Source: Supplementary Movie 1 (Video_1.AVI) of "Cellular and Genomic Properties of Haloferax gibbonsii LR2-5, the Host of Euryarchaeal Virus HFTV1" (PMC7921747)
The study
The authors characterise a salt-loving archaeon, strain LR2-5, isolated from Lake Retba in Senegal together with a virus that infects it. They examine its growth, cell shape, behaviour in liquid and on semi-solid agar, and cell surface, sequence its genome, and compare it with related Haloferax strains.

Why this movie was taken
It is part of the basic description of the strain. Live, unlabelled LR2-5 cells in liquid growth medium are filmed by phase contrast on an inverted microscope with a 63× objective, at 42 °C. There is one panel, no fluorescent marker, and no mention of virus being added. The methods describe such recordings as 15 s time-lapse movies; this file has 300 frames, so about 0.05 s per frame if it covers the full 15 s. No clock or scale bar is visible in the first and last frames. The file's caption is empty, so the medium and growth phase are not known for certain.

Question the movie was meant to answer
Do LR2-5 cells in liquid medium show movement of their own, and if so, of what kind?

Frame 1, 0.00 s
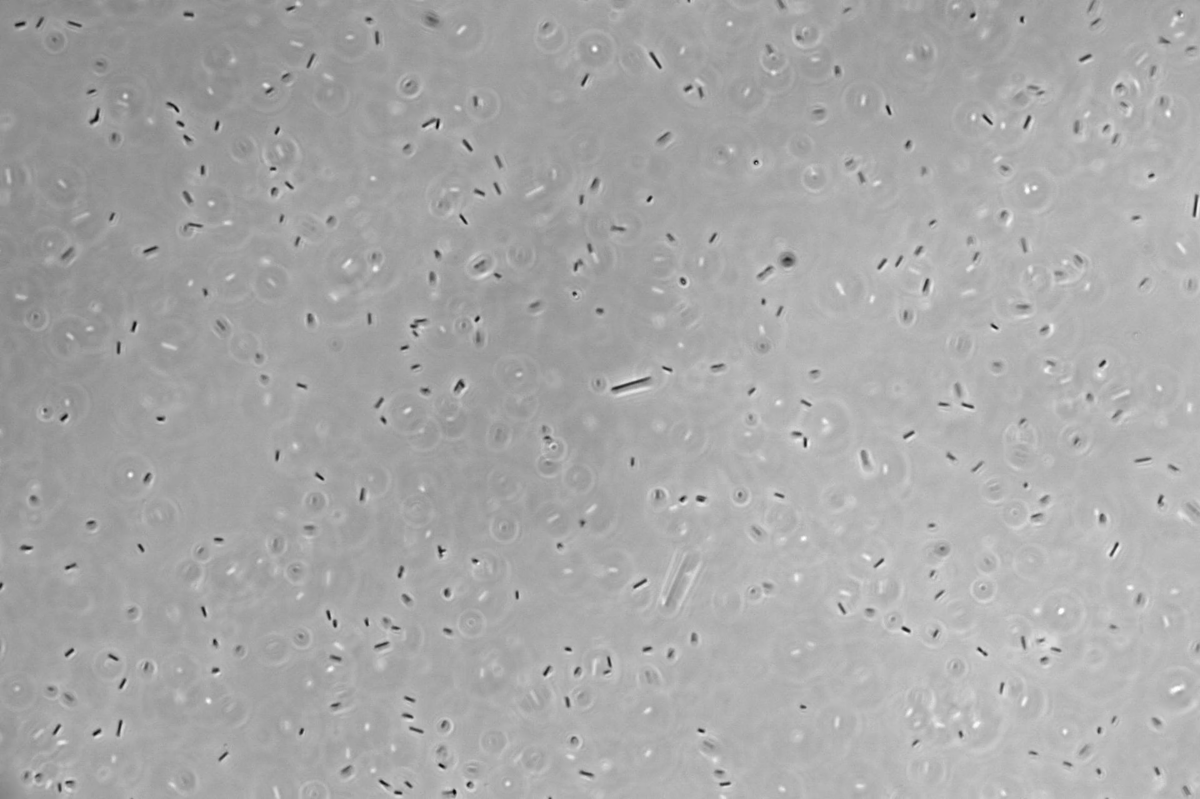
LR2-5 cells hang free in hypersaline medium as a dilute population of single archaea, each wrapped in a glycoprotein S-layer instead of a rigid peptidoglycan wall. Most cells near the focal plane are short rods, with some compact, nearly round profiles that may be rods seen end-on. In the related *Haloferax volcanii*, rods predominate in early growth and are the swimming form, while older cells flatten into non-motile discs, so this population is probably fairly young and equipped to swim.

Haloarchaea swim with archaella, helical filaments related to type IV pili and rotated by an ATP-driven motor. Reversing the rotation reverses the swimming direction, and chemotaxis proteins bias the switching. These filaments are too thin to see here, so only cell displacement can reveal their work. The movie tests whether cells make sustained, independently directed runs, or merely jitter by Brownian motion or drift together.

Cells occupy many depths, from sharp dark rods to bright or ringed out-of-focus ones, and their long axes show no common orientation. Few touch; close pairs might be recent divisions or chance overlaps. Two much longer straight objects could be elongated cells or salt crystals. A single frame cannot yet show whether any cell is swimming.

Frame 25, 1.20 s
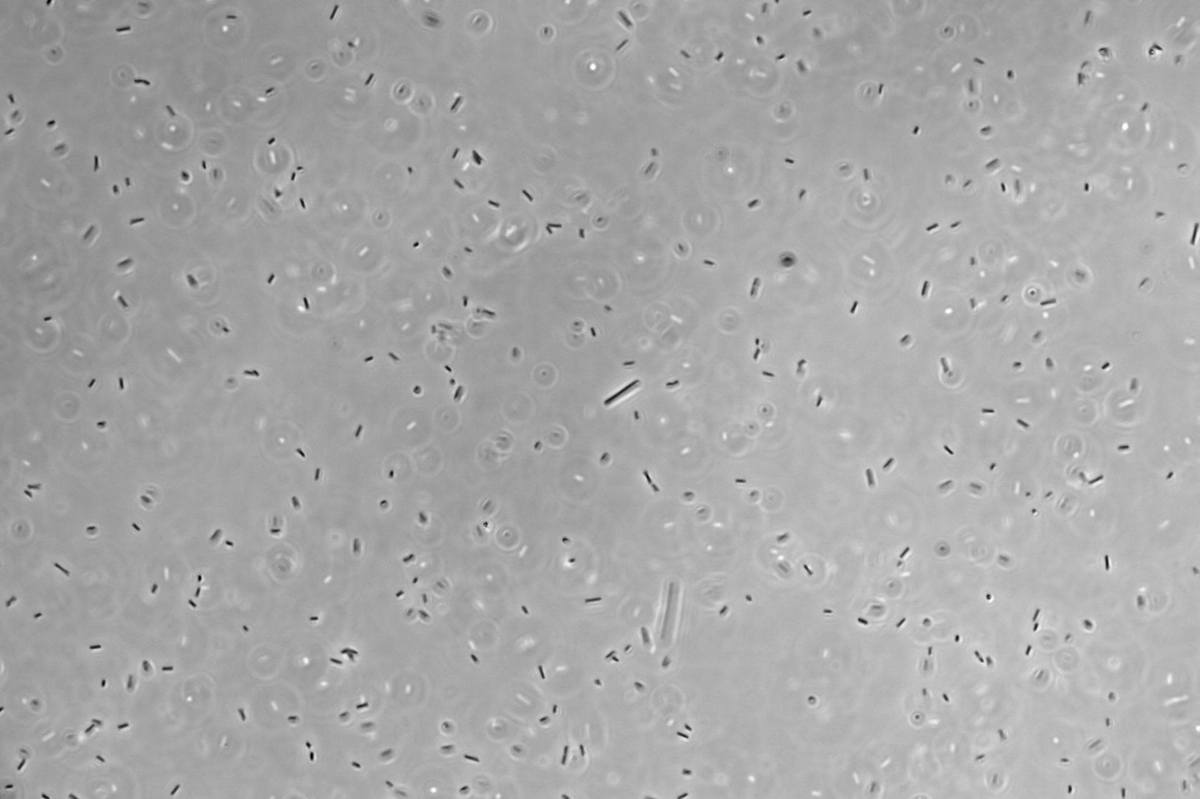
The LR2-5 cells are swimming: individual rods make steady runs in independent directions, which neither shared drift nor Brownian jitter explains. Just below the focused long rod, one short cell moves in nearly equal steps along its own axis, covering about four body lengths in 1.2 s, if the assumed timing holds. Another neighbour runs diagonally, while several cells travel sideways the opposite way. Archaella probably drive these runs, with motors at or near a pole turning the filaments to push or pull the cell; the movie cannot show filaments or their rotation.

Some runs also reverse. Near the fixed dark speck, a thick rod advances about two and a half lengths, stops near 0.75 s, then backs up about one length without turning round, as a switch in archaellar rotation would produce. Other cells barely advance, so they may be pausing, non-motile or swimming mostly in depth. Near the long rod, two separate cells converge into a close pair, showing that at least some pairs are chance encounters, not divisions.

The focused long object turns by roughly 20° and shifts less than one cell length. The defocused one instead travels nearly three lengths along its own axis, close to swimming pace; self-propulsion, pushing by cells or flow at its depth could explain this.

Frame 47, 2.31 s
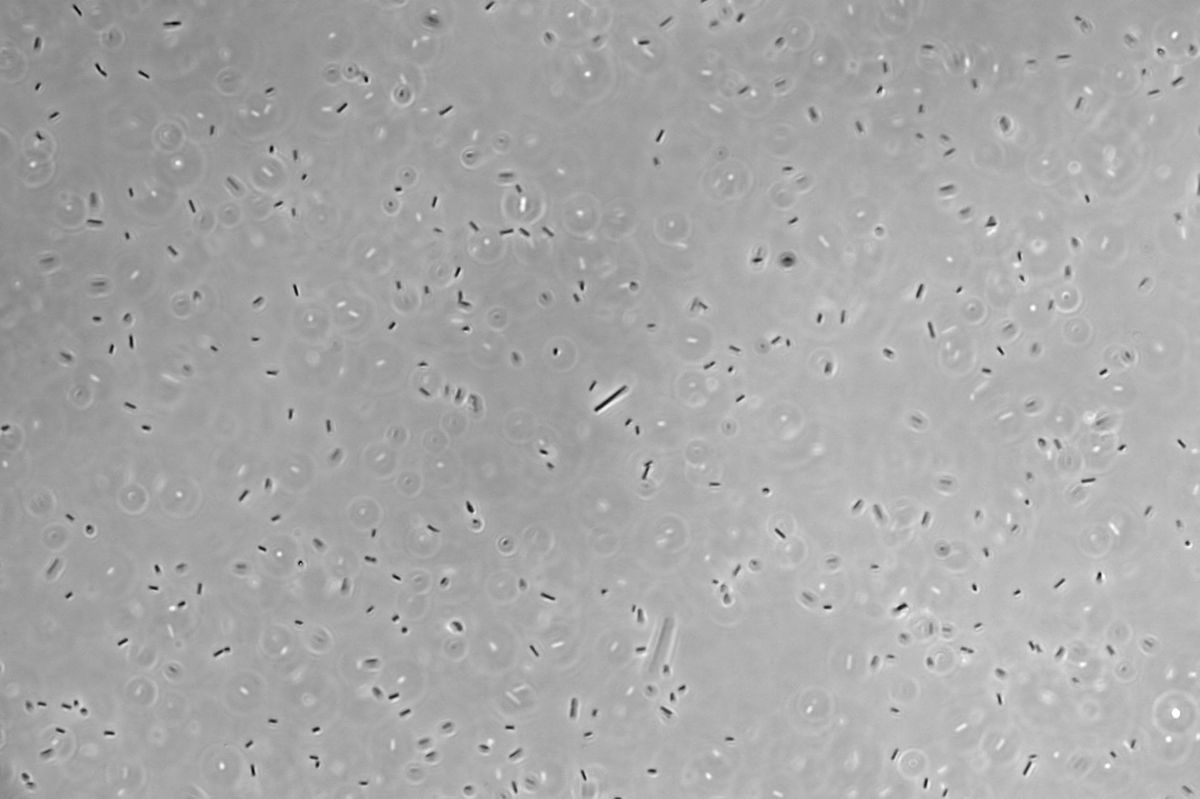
The LR2-5 cells keep swimming, and their runs also carry them through depth. On the side of the field with the fixed dark speck, two neighbouring rods run in nearly opposite directions for about two to three body lengths, both blurring steadily as they leave the focal plane. Another rod moves off along its axis from an out-of-focus cell that stays behind. A nearby sharp rod barely moves throughout, which rules out bulk flow as the cause and suggests that its motor is idle or absent.

Reversal is now clear in several cells. Beyond the speck, a short rod runs about three lengths, stops near 2.1 s and starts back the way it came. A longer rod nearer the speck advances two lengths, then backs up about one. Neither turns round, which fits archaellar motors switching rotation, as in *H. volcanii*, whose wild-type cells reverse often (PMC6509185).

Two rods also meet, cross and separate, so contact here does not lead to lasting adhesion. The focused long object shifts less than one cell length, but the defocused one moves on along its axis by more than two lengths, at the same pace as before.

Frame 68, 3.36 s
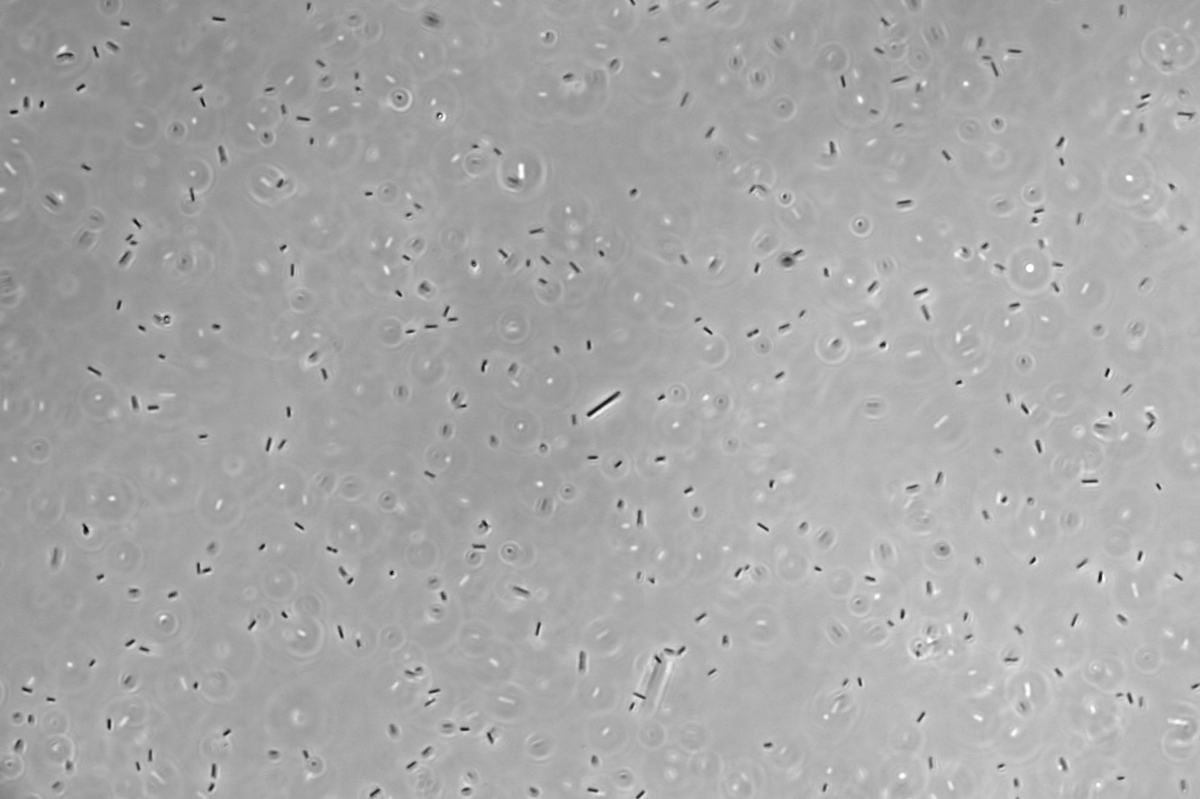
The LR2-5 cells keep swimming, though at unequal speeds. Between the two long objects, one rod runs steadily for about three body lengths, while a nearby rod creeps less than two lengths roughly the opposite way, blurring as it leaves the focal plane. A thicker rod covers about three lengths along its own axis. These differences might reflect motor output, archaellum number or swimming angle in depth; the movie cannot separate them.

Another rod swings its axis through the vertical while advancing only a little, so it reorients gradually during forward motion. Rotational diffusion or an uneven filament thrust could do this without any motor reversal. A real reversal looks different: above the focused long object, on the side away from the dark speck, a short rod advances about one and a half lengths, stops near 3.0 s and backs up as far along the same line.

The focused long object only rocks and drifts, consistent with passive suspension. The defocused one moves on lengthwise by about three cell lengths, keeping its pace. Drift at its own depth, pushing by the cells crossing near its ends, or swimming all remain possible, since its different focus leaves contact unproven.

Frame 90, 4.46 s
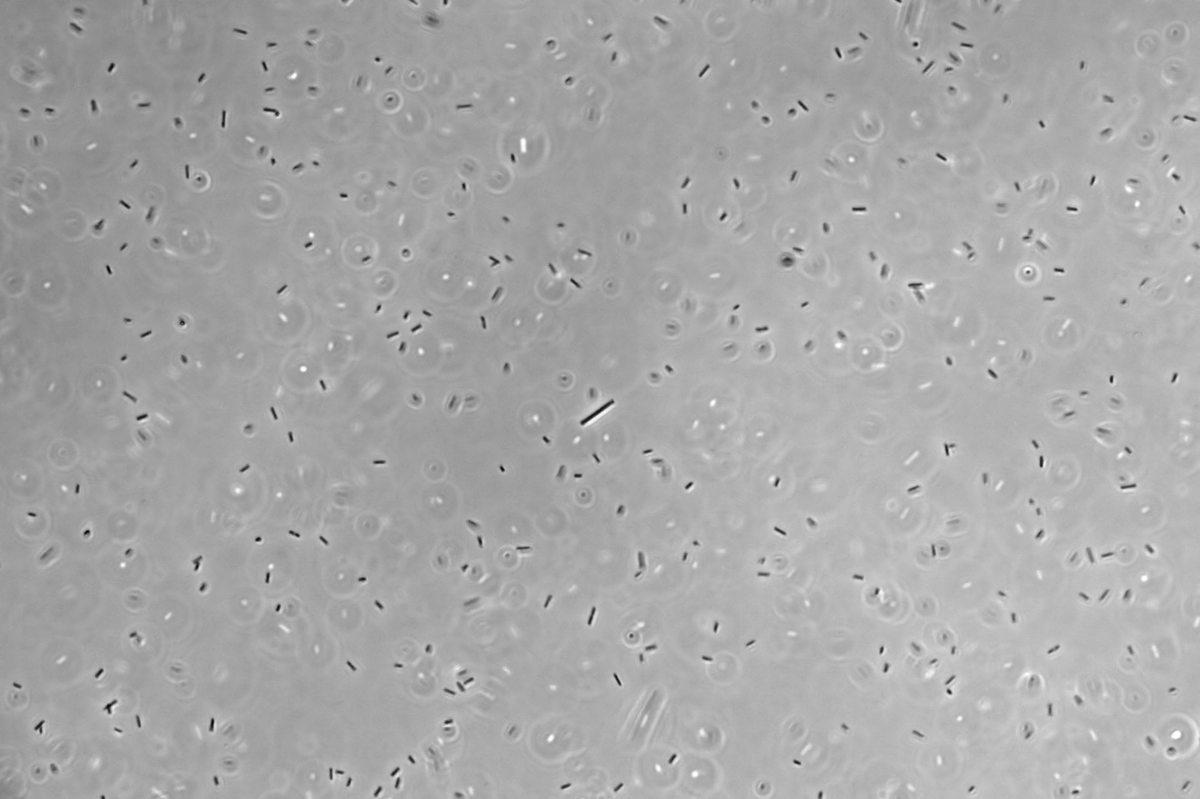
The LR2-5 cells keep swimming, and neighbouring rods now show steady runs, a pause-like stop and a reversal. One rod passes the end of the focused long object along its own axis, gaining three to four body lengths in near-equal steps. Another travels sideways about four lengths while its axis levels out, again a gradual reorientation. Between them, a third rod advances about two lengths, then nearly halts for the last 0.3 s as its outline turns compact. It could have stopped its motor, or tipped end-on so that further swimming runs through depth; this view cannot decide. A fourth cell beside it shifts less than one length throughout, so the runners probably power themselves.

Further down, between the two long objects, a compact rod moves away from the focused one by nearly two lengths, stops near 4.0 s and comes back more than one length on the same line, as a switch in archaellar rotation would produce.

The defocused long object continues lengthwise by about three cell lengths. It keeps moving after the dark rods near its ends have left, which weakens pushing by those cells as the explanation; drift at its own depth or swimming remain possible. The focused long object barely moves.

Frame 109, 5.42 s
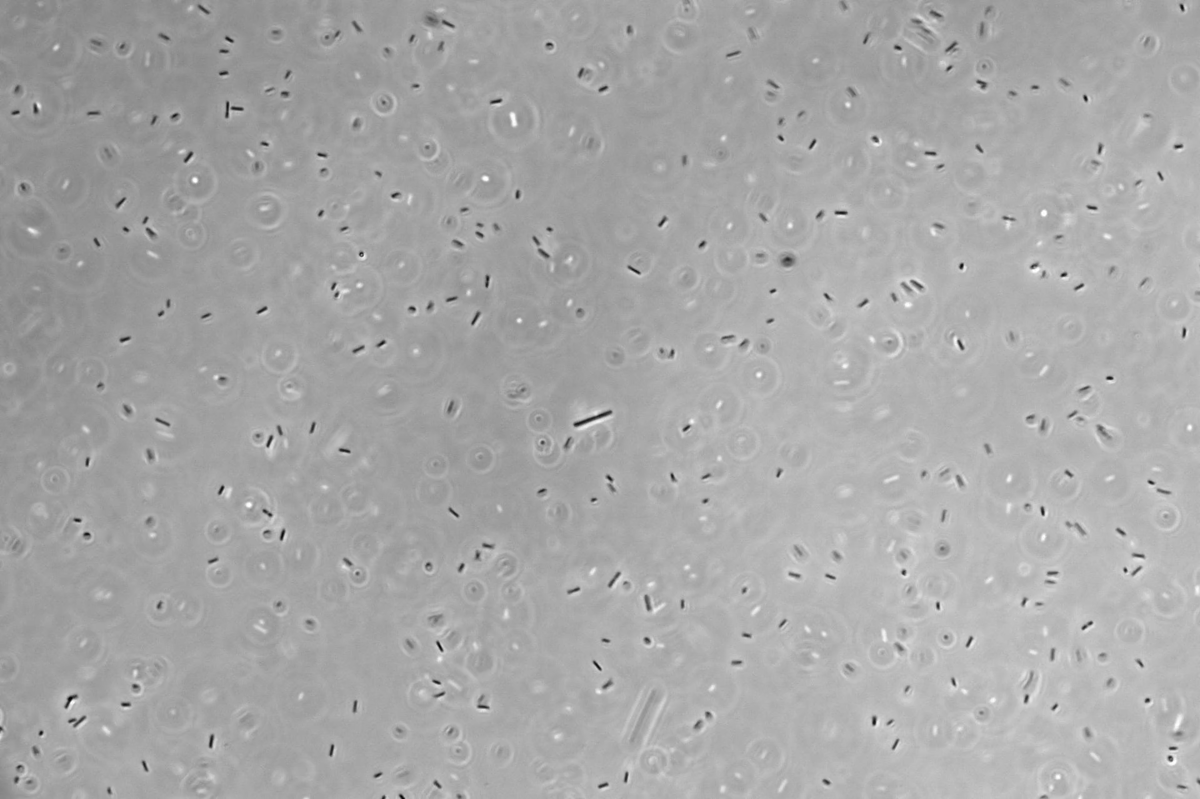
The LR2-5 cells keep swimming, and rods heading opposite ways now pass without adhering. Up and to one side of the focused long object, two rods approach nearly head-on, overlap briefly and separate, each continuing roughly the way it came. Shared flow cannot produce that. Nearby, two other rods travel in line in the same direction, so matching headings can also occur, perhaps by chance.

Below them, one rod runs about three body lengths and then slows sharply, without clearly backing up. Its archaellar motor may be slowing or pausing, or the cell may be tilting. Another rod creeps forward while swinging from steep to nearly level, again steering without visible reversal. A blurred cell holds its place as its close neighbour leaves.

The focused long object turns by roughly 15° with little displacement, as thermal rotation could do. The defocused one has largely stopped advancing, which weakens steady drift as the explanation for its earlier movement; intermittent swimming or transient local flow remains possible.

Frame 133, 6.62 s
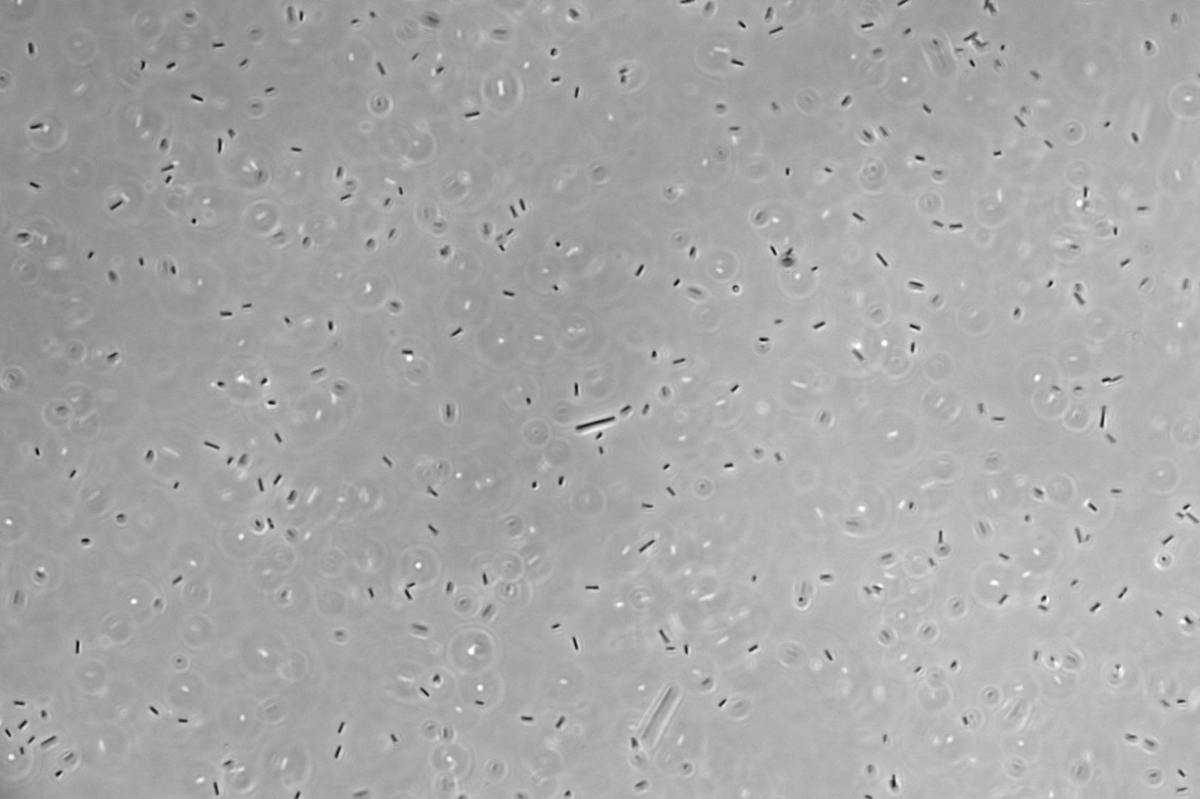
The LR2-5 cells keep swimming, and a touching or overlapping pair now separates in different directions. Just below the focused long object, one rod heads toward it for about three body lengths while its former neighbour runs sideways and away. Chance overlap of independent swimmers explains this better than recent division, though the movie does not show how they met. A third rod follows the first, and the leader slows beside the long object; I cannot tell whether contact, tilting or a weaker archaellar motor is responsible.

Another rod swings upright as it passes the object's other end, sharpening into focus and then slowing without backing up. Others do reverse: well away from the object, toward the field edge farther from the dark speck, a rod runs two lengths, stops near 6.0 s and backs up two lengths along the same axis. Further down, a longer rod runs about three lengths along its own axis, while one beside it creeps barely more than one. A blurred cell again stays put, arguing against bulk flow.

The focused long object stays in place as swimmers pass. The defocused one shifts about one cell length sideways and stops, which looks more like passive displacement than swimming.

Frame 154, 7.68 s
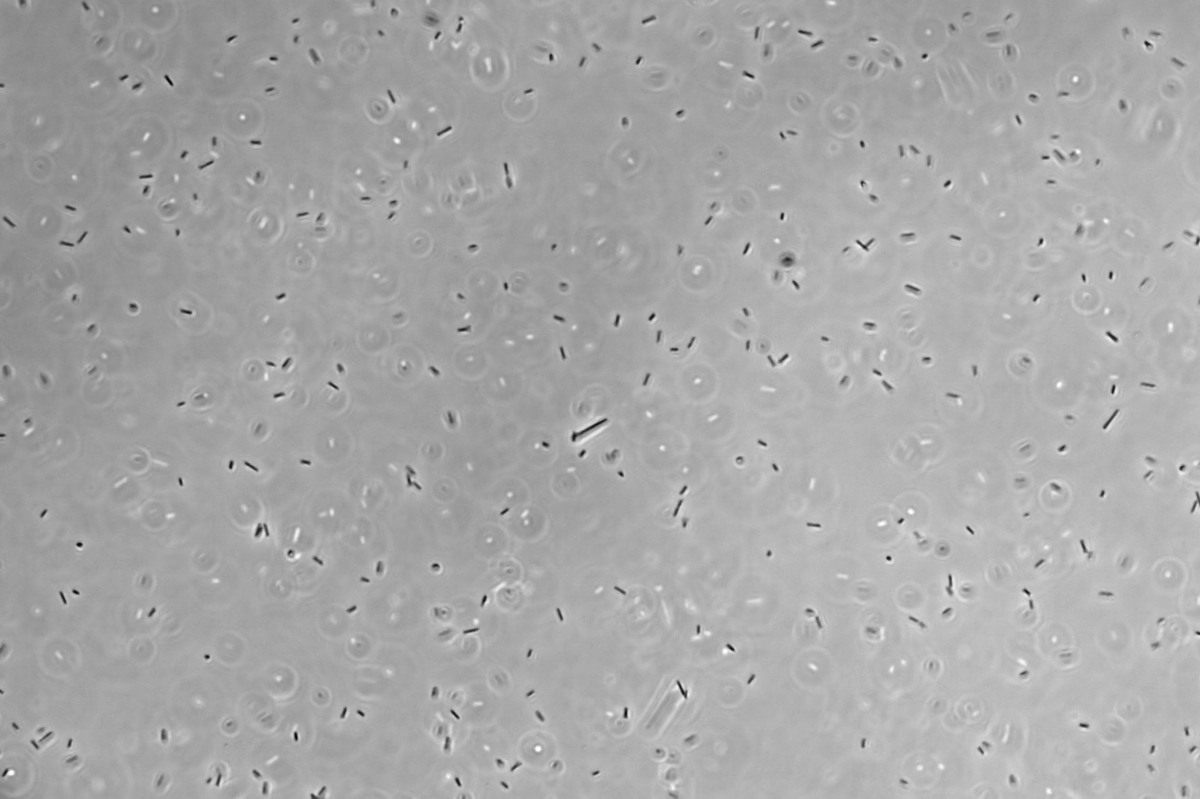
The LR2-5 cells keep swimming, and their independent runs now both make and break encounters. On the opposite side of the focused long object from the dark speck, three rods converge from different directions: one travels about three body lengths while the others move less than two, and all three end up close together or overlapping. Such convergence argues against shared flow. Whether they touch is unclear. Type IV pili promote adhesion in *H. volcanii*, but that is mainly known for surfaces, and chance crossing is enough here. Further down, two rods cross in an X, open into a V and separate, again without sticking.

A blurred cell nearby barely moves, so the runners probably power themselves.

One rod reaches the focused long object's lower end and overlaps it. The object had already turned by roughly 15°, so that cell did not start the rotation. Another rod runs about four lengths to overlap the defocused object, but their different focus leaves contact unproven. Well above the focused object, a rod advances nearly two lengths, stops near 7.3 s and returns more than two along much the same line: another clear reversal.

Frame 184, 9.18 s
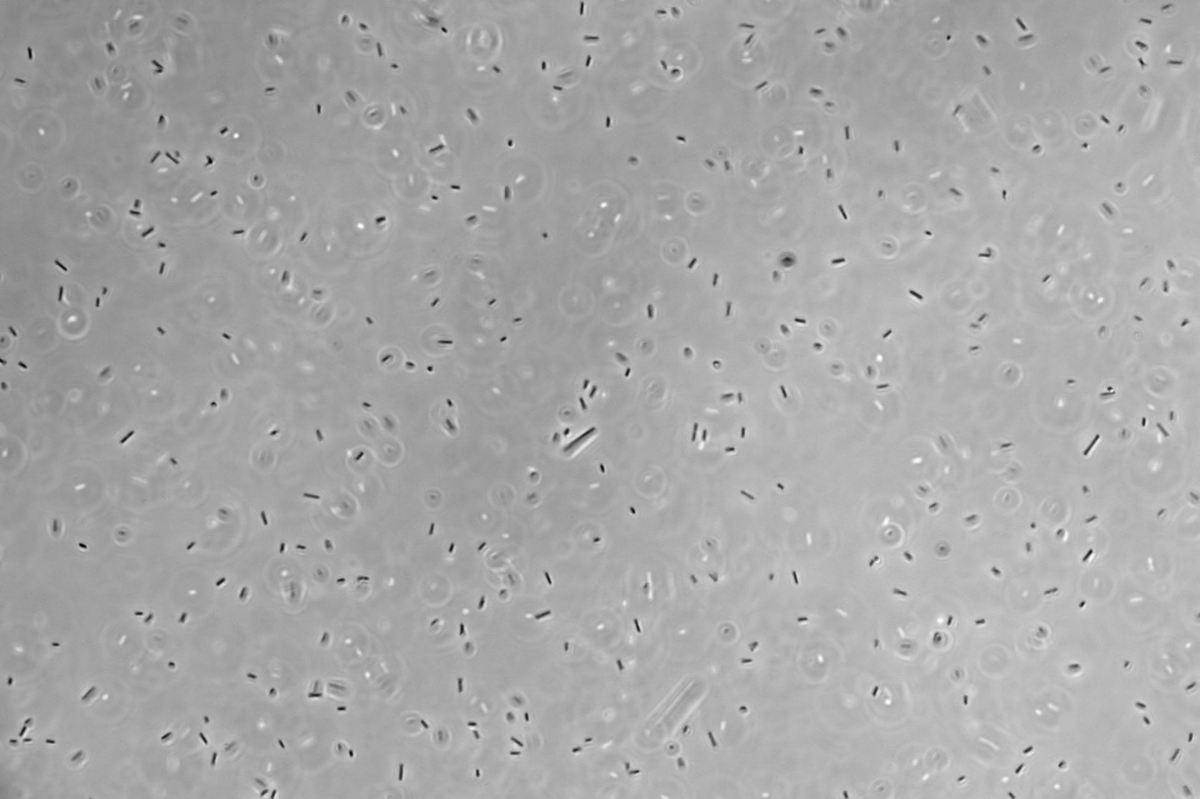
The LR2-5 cells keep swimming, and part of the last interval's convergence now dissolves: of the crowded rods beside the focused long object, two depart in roughly opposite directions. One covers about three to four body lengths; the other blurs as it moves away. A nearby blurred cell stays put throughout, so flow did not pull them apart, and any contact was brief rather than adhesive. Just above the long object, two other rods meet nearly head-on, overlap and separate.

Below it, one rod gains four to five lengths in almost equal steps, as expected if its archaellar motor turned steadily in one direction for the full 1.5 s. Two neighbours swim about three lengths, one upward and one downward; the latter swings from shallow to steep as it advances, again without reversing.

Other motors switch. Above the dark speck, a rod runs three lengths, stops near 8.7 s and backs away by nearly two. Above the long object, another halts near 7.9 s and then runs back toward it for about four lengths.

The focused object turns back about 10° and drifts roughly one cell length, and the defocused one only rocks. Both behave like passive bodies, possibly nudged by swimmers.

